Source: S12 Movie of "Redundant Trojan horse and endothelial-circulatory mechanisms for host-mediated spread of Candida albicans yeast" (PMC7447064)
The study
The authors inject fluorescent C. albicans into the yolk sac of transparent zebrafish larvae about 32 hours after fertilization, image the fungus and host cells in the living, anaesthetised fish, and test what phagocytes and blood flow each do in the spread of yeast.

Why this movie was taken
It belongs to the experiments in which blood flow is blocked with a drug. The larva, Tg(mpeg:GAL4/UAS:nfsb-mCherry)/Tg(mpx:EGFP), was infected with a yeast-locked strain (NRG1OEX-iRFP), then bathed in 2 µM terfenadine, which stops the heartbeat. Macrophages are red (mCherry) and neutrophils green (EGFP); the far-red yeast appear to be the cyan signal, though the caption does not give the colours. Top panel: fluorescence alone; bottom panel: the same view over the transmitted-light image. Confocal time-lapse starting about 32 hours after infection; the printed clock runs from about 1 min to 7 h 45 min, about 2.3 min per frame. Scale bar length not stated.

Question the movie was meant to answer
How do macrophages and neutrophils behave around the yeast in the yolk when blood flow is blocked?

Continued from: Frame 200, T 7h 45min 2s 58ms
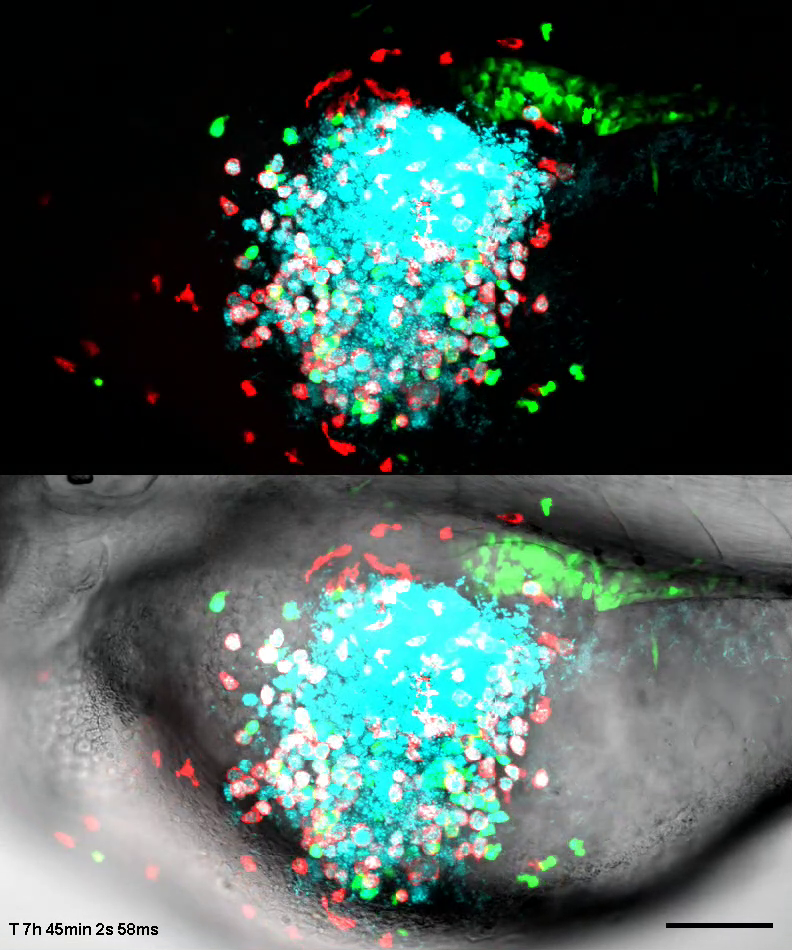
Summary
Phagocytes in this larva find yeast in the yolk by crawling, probably steered by local chemoattractants. At about 1 min a dense yeast mass already holds many yeast-associated macrophages, with loaded and unloaded neutrophils among them. Unloaded neutrophils are fastest, at first moving about one cell width per 2.3 min and about twice as fast as unloaded macrophages; loaded cells of both types are slower still. At about 30 to 36 min a yeast-filled neutrophil and a loaded macrophage lose their labels and leave bare yeast clumps, which neutrophils and then macrophages crowd around. A macrophage appears to engulf one clump at about 2 h 20 min. Macrophages from farther tailward arrive around 3 h 12 min to 3 h 38 min. From 6 h 49 min another gathers loose yeast into a single body.

The mass loosens rather than keeping its outline. Its ventral edge advances about five cell widths, and yeast bodies standing clear of the core rise from about 8 to over 25, mostly in macrophages. This is local spreading or yolk deformation, not distant export.

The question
Both cell types remain motile and keep reaching the yeast under terfenadine. Neutrophils arrive, touch other cells and leave within minutes; loaded macrophages mostly stay in or near the mass, while unloaded ones approach, probe and sometimes withdraw. One neutrophil carries yeast about seven cell widths from the mass in the first hour, its yeast signal fades by more than half, and it returns near 4 h 20 min. A head-side neutrophil later ends a few cell widths out, fading similarly. No cell is seen carrying yeast far.

The movie answers the descriptive question clearly. Uptake is convincing in one late case and likely in one earlier one, but overlap leaves most others open. Whether blocked flow changes behaviour or limits spread stays open: flow is not visibly measured, and distant tissues lie outside the field. Terfenadine at a higher dose slowed the heart with partial block in other larvae (PMC8533351), so arrest needs checking in each fish. In sibling larvae S1 and S2, for which no flow blocker is mentioned, many yeast-loaded neutrophils lie off the mass, but views and infections differ. In the valproate-treated larva S13, also flow-blocked, scattered yeast specks on the head side of the yolk rise strongly after 1.5 h, so local scatter can occur without flow.

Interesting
1. Loaded phagocytes can lose their label within minutes and leave yeast behind, and others then gather. Host-cell death is the likeliest reading; expulsion or reporter loss are alternatives. Confidence is moderate. Test with a membrane-integrity dye or a second cytoplasmic reporter, and count arrivals before and after each loss.

2. Yeast signal fades inside neutrophils that leave the mass, while their EGFP stays bright. Digestion, release or a change of depth could each do this; confidence is moderate for the change, low for the cause. Use a yeast viability reporter and three-dimensional tracking.

3. An elongated organ dorsal to the yolk, probably gut, gains green-channel signal steadily from about 1 h 30 min, becoming cell-like by the end; a thin green thread appears below it at about 7 h. A fainter patch also lies beside the infection in S1, so the drug may not be the cause. Autofluorescence or EGFP expression could explain it. Test with non-transgenic, uninfected and vehicle-treated siblings and spectral imaging.

4. Scattered yeast in the lower tail-side yolk nearly vanish within about 70 min, while the dorsal yeast trail does not dim, which argues against bleaching. Clearance by crossing phagocytes is possible, but a focus change is not excluded. Compare full stacks with and without phagocyte ablation.

